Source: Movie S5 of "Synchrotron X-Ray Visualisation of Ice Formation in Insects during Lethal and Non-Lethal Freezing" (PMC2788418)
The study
The authors use synchrotron x-ray phase-contrast imaging to watch ice form inside intact third-instar larvae of two drosophilid flies. They compare diapausing Chymomyza amoena, a state known to be able to survive internal ice, with non-diapausing C. amoena and Drosophila melanogaster, which do not survive it.

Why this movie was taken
It is the example of a diapausing C. amoena larva freezing at a relatively low temperature (supercooling point −16.5°C). The larva hangs from a thermocouple (the dark, rounded object) in an air-filled chamber cooled at 0.5°C per min. Left: the x-ray image, a two-dimensional projection with no stain or marker; the air-filled tracheae are visible, but many soft tissues cannot be told apart. Right: a subtraction image, white where pixels differ between one frame and the next. Images were captured at about 3.3 Hz (about 0.3 s apart); the movie plays at about 3× normal speed. No clock or scale bar is printed in the frames shown.

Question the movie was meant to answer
What changes can be seen inside and in the outline of the larva as it freezes, where, and over what time?

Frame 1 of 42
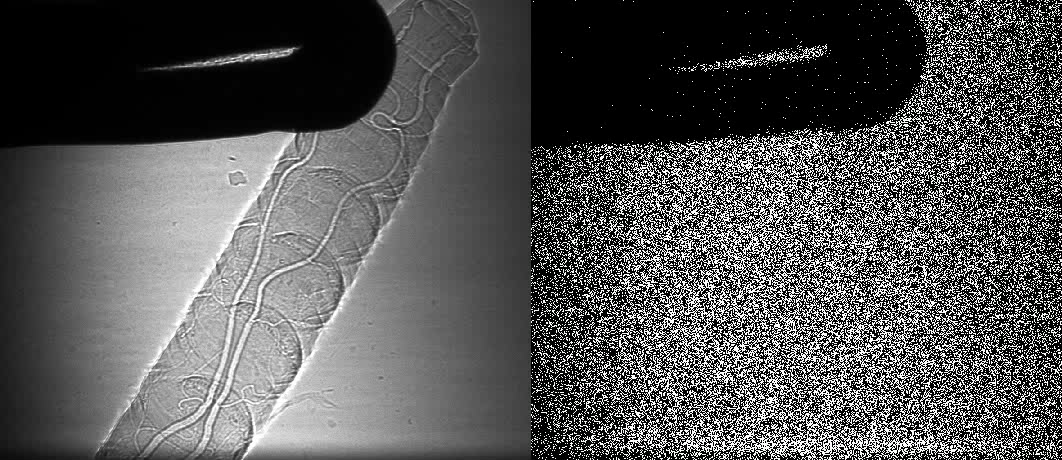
The larva is a fluid-filled tube: a flexible cuticle and muscle layer enclose haemolymph that bathes the gut, fat body and other organs directly. Two air-filled tracheal trunks run along the body and give off finer branches that carry oxygen to the tissues. Air refracts x-rays differently from tissue, so the trunks stand out sharply, while the rounded contours between them could be fat body or gut and cannot be assigned with confidence.

In diapause, development is halted and metabolism is low; in other cold-hardy insects this state often comes with accumulated solutes that limit how much water freezes. Body water can stay liquid well below its melting point until a nucleator starts a crystal. Ice would then probably spread through the continuous haemolymph, expanding as it forms and pushing on organs, tracheae and cuticle. The experiment asks where and how fast that happens in an animal able to survive it.

For now the larva is probably supercooled and still liquid. Its tracheae are continuous and gas-filled, its outline is smooth, and the subtraction image holds only even noise with no trace of the body, so neither muscle movement nor advancing ice is detectable. One frame cannot itself prove that no ice is present.

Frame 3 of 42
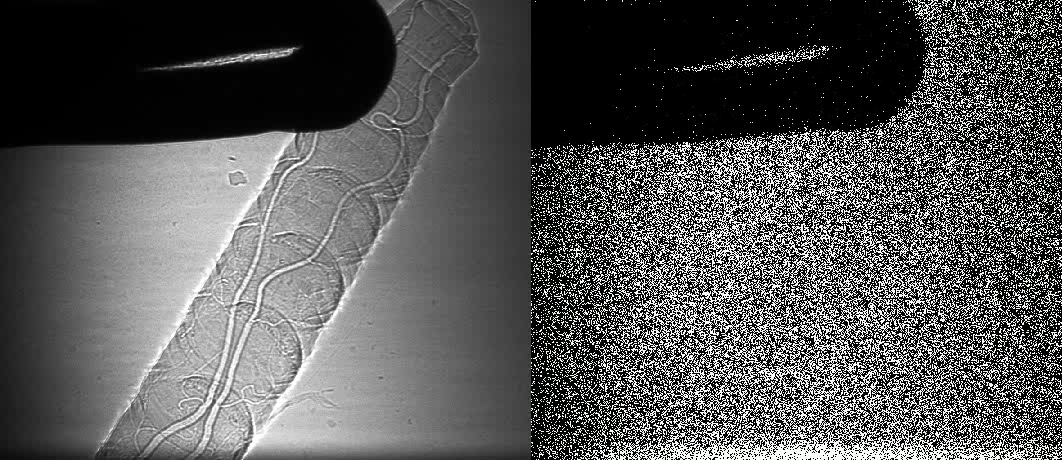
The larva did not visibly change: its tracheal trunks keep the same course and calibre, the rounded organ contours stay in place, and the cuticle outline has not widened. The subtraction image still shows no trace of the body. Its brighter strip along the lower margin runs through the surrounding air as well as the larva, so it reflects the beam rather than ice.

If these are successive captures, only about 0.6 s passed, in which the chamber cooled by roughly 0.005°C. The stillness therefore fits body fluid that is still supercooled and waiting for a chance nucleation event, in a chilled animal with no detectable body-wall or gut contractions. Ice that had formed without displacing any tissue or air-tissue boundary could go unseen here, so this is a baseline for motion and not proof that the body is fully liquid.

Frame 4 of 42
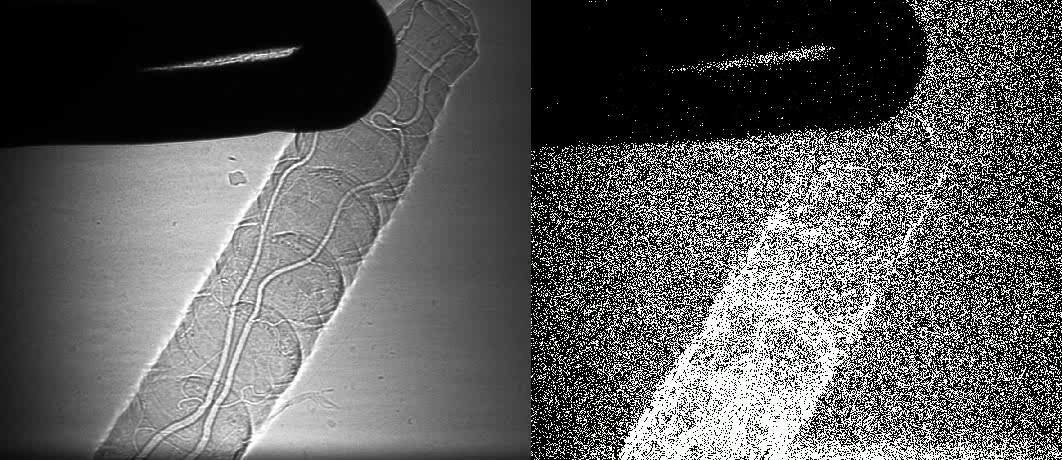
Freezing has probably begun, with the first disturbance now reaching the tissues of the larva. The subtraction image, featureless one frame earlier, now shows the body: change is densest in the part farthest from the thermocouple, covering both the interior and the cuticle margins, and thins to traces along the margin near the attachment. Yet tracheal course and calibre and the cuticle outline look almost the same in the x-ray image, so displacements are still very small.

If frames are successive captures, this appeared within about 0.3 s, which fits rapid ice growth through supercooled haemolymph, the expanding ice nudging organs and body wall. The gradient suggests that ice started in the far part of the body, perhaps out of view, and is advancing toward the thermocouple. However, a slight swing about the attachment, or a muscle contraction, could also move the far end most. Ice itself is not resolved, so neither front nor nucleation site can be placed yet.

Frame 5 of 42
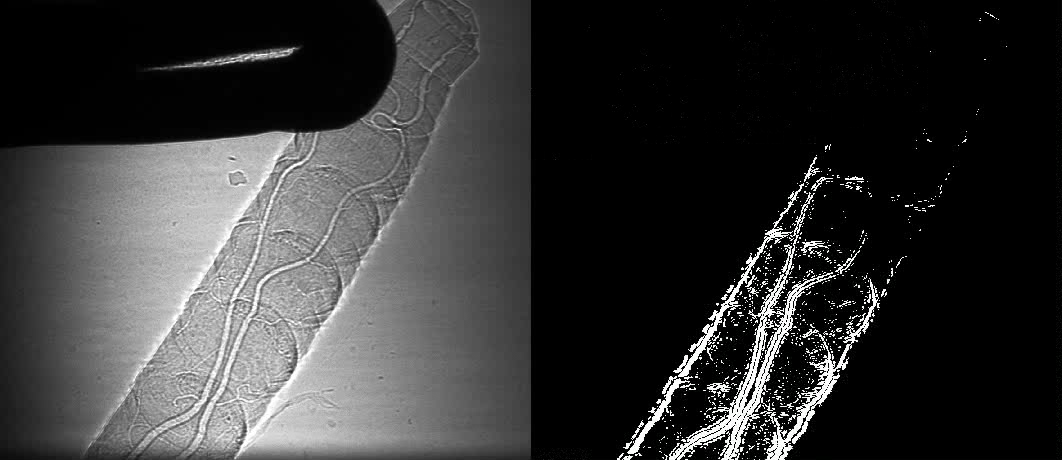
Ice has probably just spread through most of the visible larva, because two things change at once: the body jumps sideways, and its tissues take on a fine new grain. Both cuticle margins shift the same way, from almost nothing near the thermocouple to about 6% of body width in the far part, with no more than about 1% widening. The trunks and organ contours move with them, while the end beyond the thermocouple barely changes; background noise drops out because display scaling follows the large shift.

Bending or pivoting about the attachment accounts for the gradient, so the gradient no longer argues for ice advancing toward the thermocouple. It does not account for the grain. Once the shift is allowed for, the tissue no longer matches the previous frame: faint lines within the organs are giving way to small granules, as expected if many ice crystals grow quickly in supercooled body fluid. A muscle contraction could bend the body but should not roughen it this way. All this took about 0.3 s, too fast to place a front or nucleation site. The tracheae stay continuous and gas-filled.

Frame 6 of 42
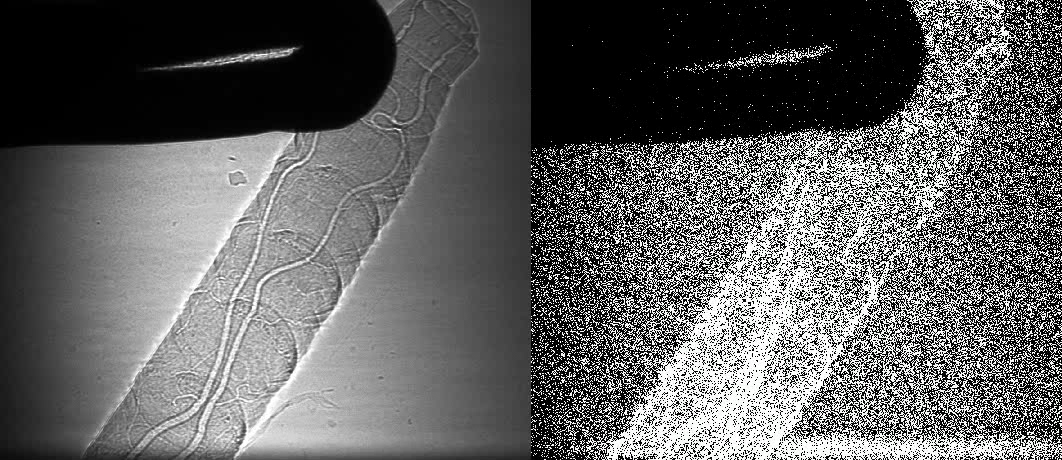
The larva's displacement has slowed sharply, but its tissues are still changing. The margins, trunks and organ contours creep less than 1% of body width farther in the same direction, most of all far from the thermocouple, and the granules that appeared inside the far part are becoming more distinct. The return of background noise in the subtraction image fits a smaller change setting the display scale.

A quick shift followed by a small residual one, without recoil, argues against a free swing or a brief twitch, either of which should tend to reverse. Stick-slip at the attachment could also hold the body in its new place, but it would not coarsen the tissue. The two together better fit tissue pushed aside by growing ice, with crystals now thickening where they formed.

Change also shows in the body beyond the thermocouple, where the earlier scaling could have hidden it, so its appearance there cannot be timed as ice arriving. The tracheae remain gas-filled, and any widening of the body is still below about 1%.

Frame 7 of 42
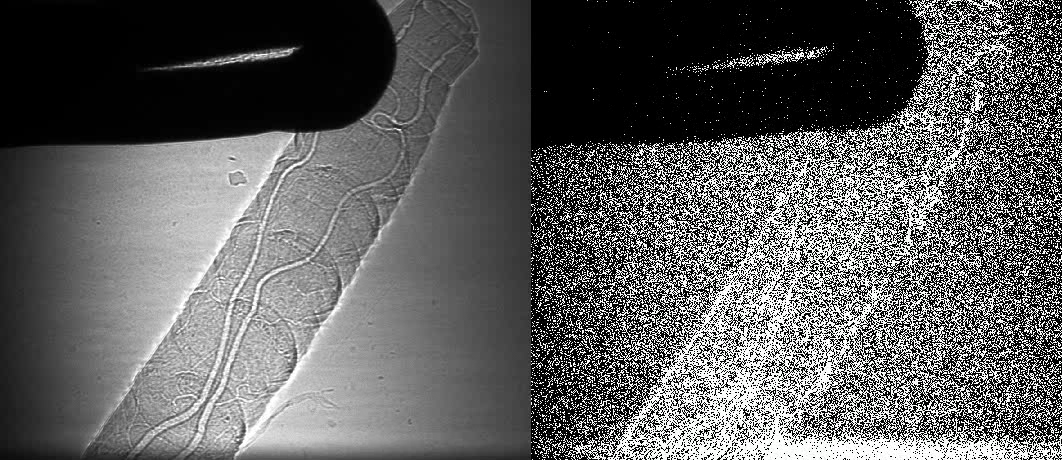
The larva's tissues are hardly moving now, yet they keep coarsening, so ice growth has probably outlasted the push. The margins and trunks creep on by a few tenths of a percent of body width, and the broad bands along them in the subtraction image have shrunk to thin, broken lines, denser far from the thermocouple. In the x-ray image the far half has become visibly more granular, from the spaces between the trunks to the rounded contours against the body wall, while the air beside the larva keeps the same texture.

Thin traces also run along the cuticle beside and beyond the thermocouple, so the whole visible body is still adjusting slightly and not just the far part.

A shift that dies away without reversing, leaving tissue that goes on roughening, fits a first burst of crystals followed by slower growth around them. Released heat has probably warmed the remaining fluid and slowed that growth. The airways remain gas-filled, and no single front can be drawn through the grain yet.

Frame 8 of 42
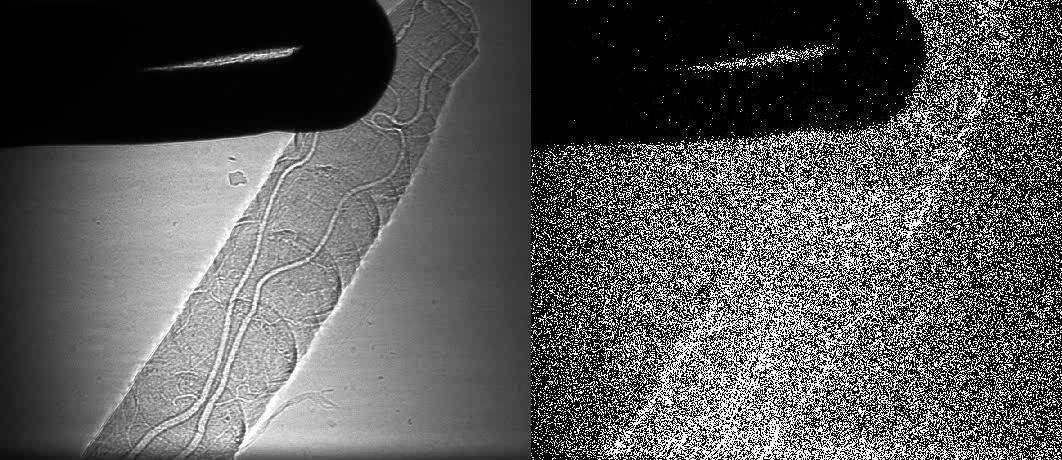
The larva has almost stopped shifting, while ice probably goes on thickening inside it. The traces along the tracheae and organ contours have weakened to broken streaks, but the body as a whole still changes more than the surrounding air. Far tissue keeps gaining grain, and in the subtraction image a diffuse patch of change also lies across the body about one organ nearer the thermocouple than mid-body.

The rapid displacement has therefore faded over about 1 s, if these are successive captures, without the tissues springing back. A slip or posture change would leave the tissue looking as it did before; instead its smooth organs have turned granular and stayed so. I therefore take the shift as the onset of visible freezing, although neither temperature nor crystal structure is measured here.

The tracheal trunks keep their calibre, and the body has widened by about 1% at most. What grows now does so in place, with little room taken from organs or airways.

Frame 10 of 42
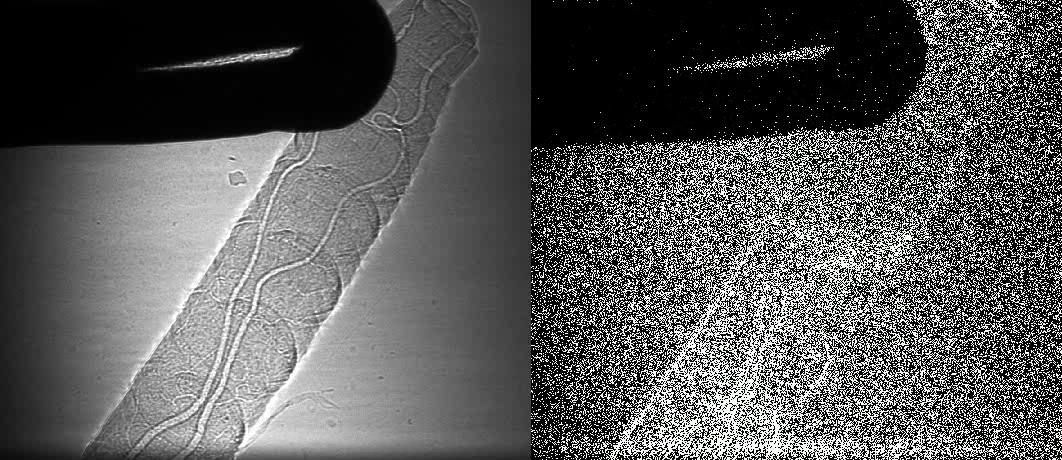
Ice growth is now uneven along the larva: the tissue nearest the thermocouple is falling quiet while mid-body and the far part keep changing. The far margin, the tracheal trunks and a rounded organ contour still creep in the same direction as before, by under 0.5% of body width since frame 8, which is a slow continuation and not a new movement. A separate patch of change stands out at mid-body, where one trunk bends between two rounded contours, and reaches toward the body wall.

A simple pivot should give a smooth gradient, not a patch with little change just beyond it. The patch lies slightly farther from the thermocouple than the diffuse one seen at frame 8, so if ice is advancing it is going away from the thermocouple, opposite to my first guess. Local buckling could also produce one patch, but the grain is rising there too. The tracheae stay gas-filled with unchanged calibre.

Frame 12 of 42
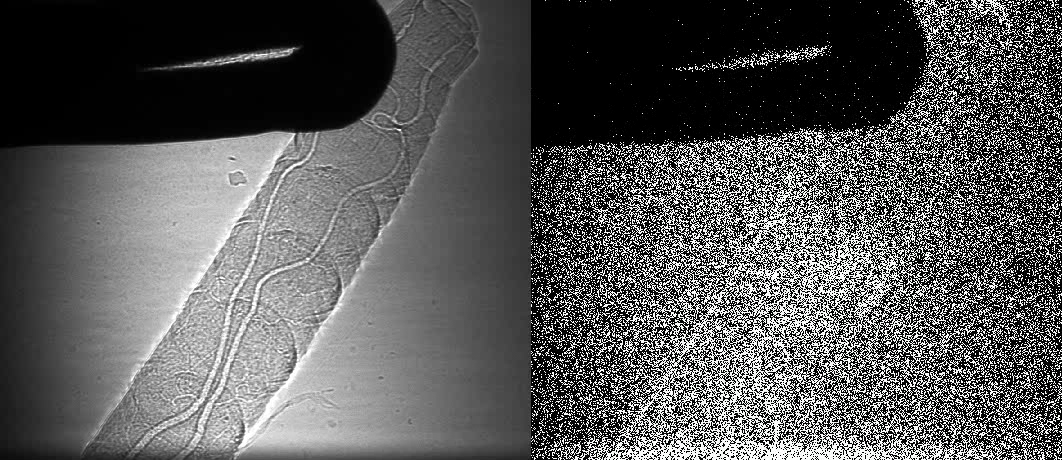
The larva's tissues are still changing across mid-body and the far part, while the region nearer the thermocouple stays quiet. The streaks along the far margin, trunks and organ contour are fading because the body has nearly stopped shifting. What remains is a broad haze centred beyond the bend in one trunk, and it follows the body and not the air on either side. Within it the grain of the x-ray image keeps sharpening, and fine tracheal branches are becoming harder to pick out among the granules.

The mid-body patch is thus not a brief pulse. It has widened into a zone where tissue alters without much displacement, as expected if water between the first crystals is now freezing. The quiet tissue behind it has changed in appearance since before the shift and now stays the same, so growth there has probably slowed greatly.

The trunks keep their calibre. The far body is about 1% wider than before the shift, close to the limit of what can be told.

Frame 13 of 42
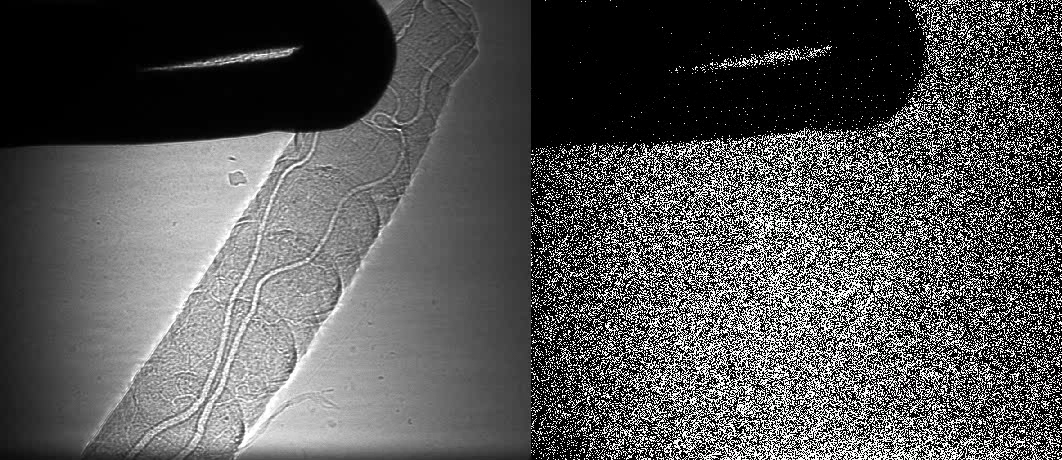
Freezing probably continues in a zone just beyond the bend in one trunk, although the larva as a whole has nearly stopped moving. The last streaks along the far cuticle and trunks are gone from the subtraction image, and those structures hold their places. A weak haze still marks the interior of the rounded organ beyond the bend, with a short arc where that organ meets the body wall, and both lie within the body outline. The tissue there is more granular than one frame earlier by only a little, but it has coarsened steadily since the shift.

Stillness of the margins is therefore not stillness of the ice. After a fast first burst, growth need not push on organs enough to move them; it can fill the fluid between existing crystals. This separates two stages, a rapid displacement lasting about 1 s and a slower change in the texture of the tissue.

The tracheae remain gas-filled with unchanged calibre.

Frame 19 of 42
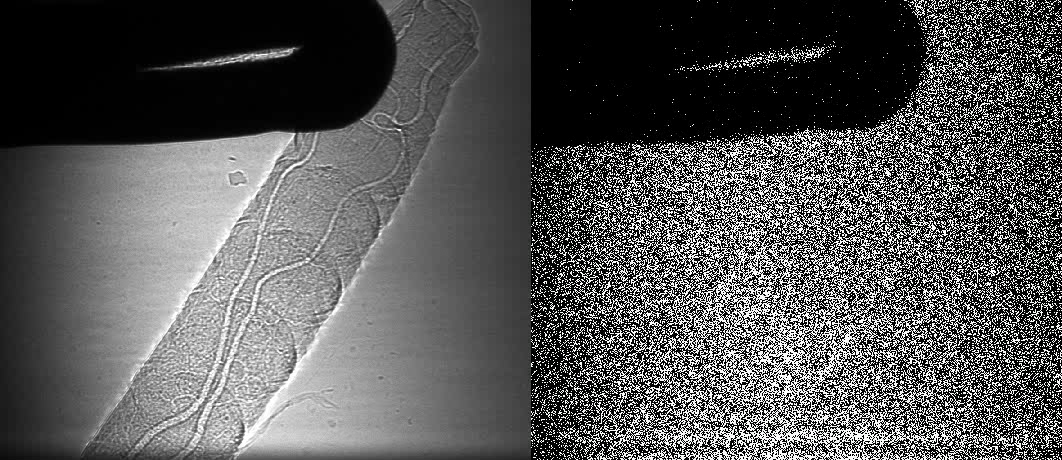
A zone of ice growth is probably moving through the larva away from the thermocouple. The band of faint change that lay just beyond the trunk bend at frame 13 now lies around the paired trunks and the next rounded organ contour, about 0.4 of a body width farther on in 1.8 s if these are successive captures, or a little over 0.2 body widths per second. Behind it the tissue is granular and quiet; within it the grain is still strengthening.

The body also widens slightly as the zone passes. Around mid-body the two margins have moved apart by a little under 0.5%, leaving the body between 1 and 2% wider than before the shift, as expansion of water on freezing could cause.

In supercooled water droplets, a burst of crystals is followed by a slower front that travels from the cold surface at a pace set by heat loss (PMC12289212). The thermocouple may act here as such a heat sink, but this is a guess. The tracheal trunks keep their calibre.

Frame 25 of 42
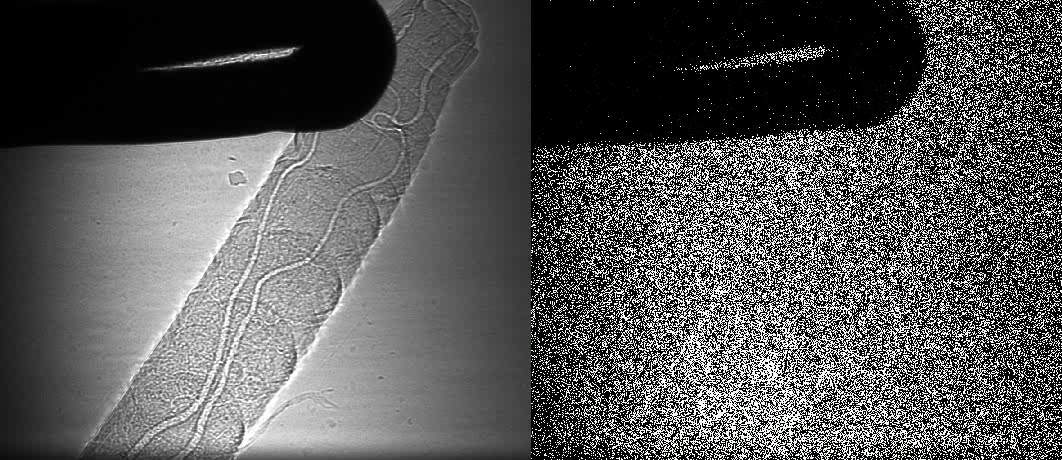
The zone of ice growth has travelled on into the far part of the larva. Faint change now clusters around the paired tracheal trunks and the neighbouring organ contour there, about half a body width beyond its place at frame 19. The pace, a little over 0.2 body widths per second, is almost the same as before. Mid-body, which changed earlier, is now quiet and keeps its coarse grain.

The margins move apart as the zone passes: the far body goes from just under 2% to nearly 3% wider than before the shift, with one margin creeping outward and the opposite one turning outward too. A pivot would carry both the same way, so this fits tissue swelling as its water freezes.

The grain is now strong enough to mask many fine tracheal branches, and the edges of the trunks look beaded where granules overlie them. The trunks themselves keep their course, calibre and gas. Whether the fine branches have narrowed or are only hidden cannot be told.

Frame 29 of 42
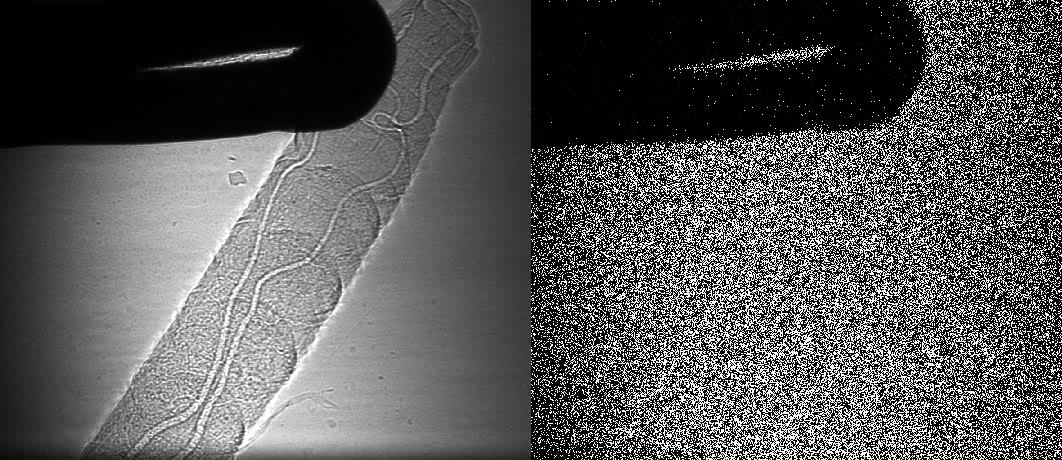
The zone of ice growth is fading at the far limit of the visible body. Over about 1.2 s, if these are successive captures, the weak change has moved on from around the paired trunks to the last visible tissue and lost nearly half its strength, while mid-body and nearer tissue hold still. It may be leaving the field of view or running out of water that can still freeze here; the image cannot separate these.

The grain has almost stopped strengthening in the body behind it. The last part to widen is the farthest: its outer margin still creeps outward, so the body there is now nearly 2% wider than before the shift, whereas the margins around mid-body have stopped.

Organ contours keep their positions beneath the granules, and the tracheal trunks remain gas-filled and of unchanged calibre. Stillness now follows a visible, lasting change of the tissue, so it probably means that rapid freezing has largely ended, and not that the haemolymph is still wholly supercooled.

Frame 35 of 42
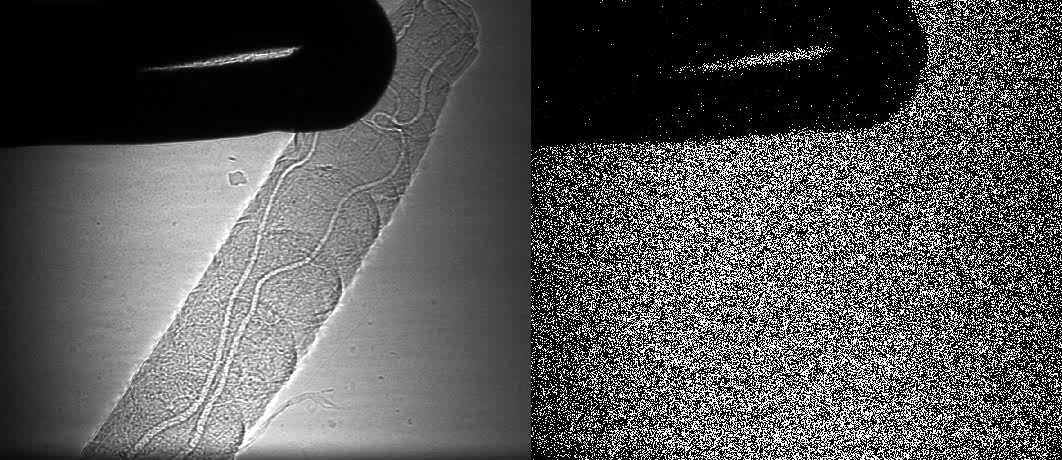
The larva has nearly stopped changing over about 1.8 s, if these are successive captures. Only the farthest part shows anything: its margins spread by another few tenths of a percent of body width in the first half of the interval, then hold. The trunks, organ contours and the rest of the cuticle keep their positions. The grain of the tissue, which had risen steadily since the early shift, is now level along the whole visible body. A bright strip that comes and goes along the lower margin crosses air and body alike, so it is beam fluctuation and not ice arriving from the far end.

The levelling-off, first near the thermocouple and last at the far end, fits a freezing zone that has passed through the visible body. The chamber cooled by only about 0.015°C meanwhile, so little further freezing would be expected from cooling alone. Ice may still be growing too slowly to see. The airways remain gas-filled, with no visible collapse.

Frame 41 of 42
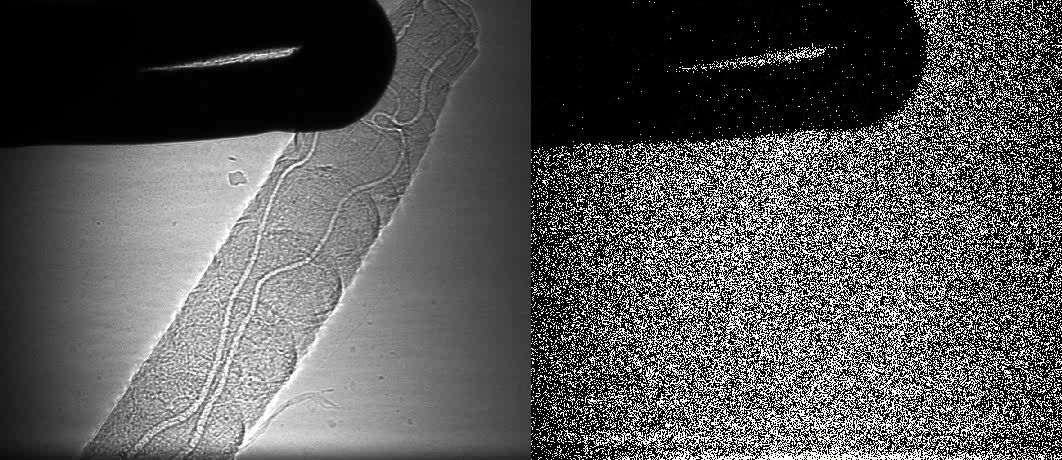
The larva did not visibly change over about 1.8 s, if these are successive captures. Its gas-filled tracheae, organ contours and cuticle margins hold their positions, and the granular texture is steady; the lower-margin strip again crosses air and body alike.

Two stages now stand apart. A fast shift with the first appearance of grain took about 1 s, and then a zone of strengthening grain and slight widening travelled away from the thermocouple for several seconds. In supercooled water droplets, a first burst of crystals releases heat and warms the mixture, after which a slower front advances as heat is lost (PMC12289212). The same sequence would explain this larva, with dissolved solutes probably leaving some water unfrozen between the crystals.

The body is left about 1–3% wider than before the shift, and the main tracheae have not collapsed. These images do not show whether the ice lies outside or inside cells, whether tissues were damaged, or whether the larva survived.

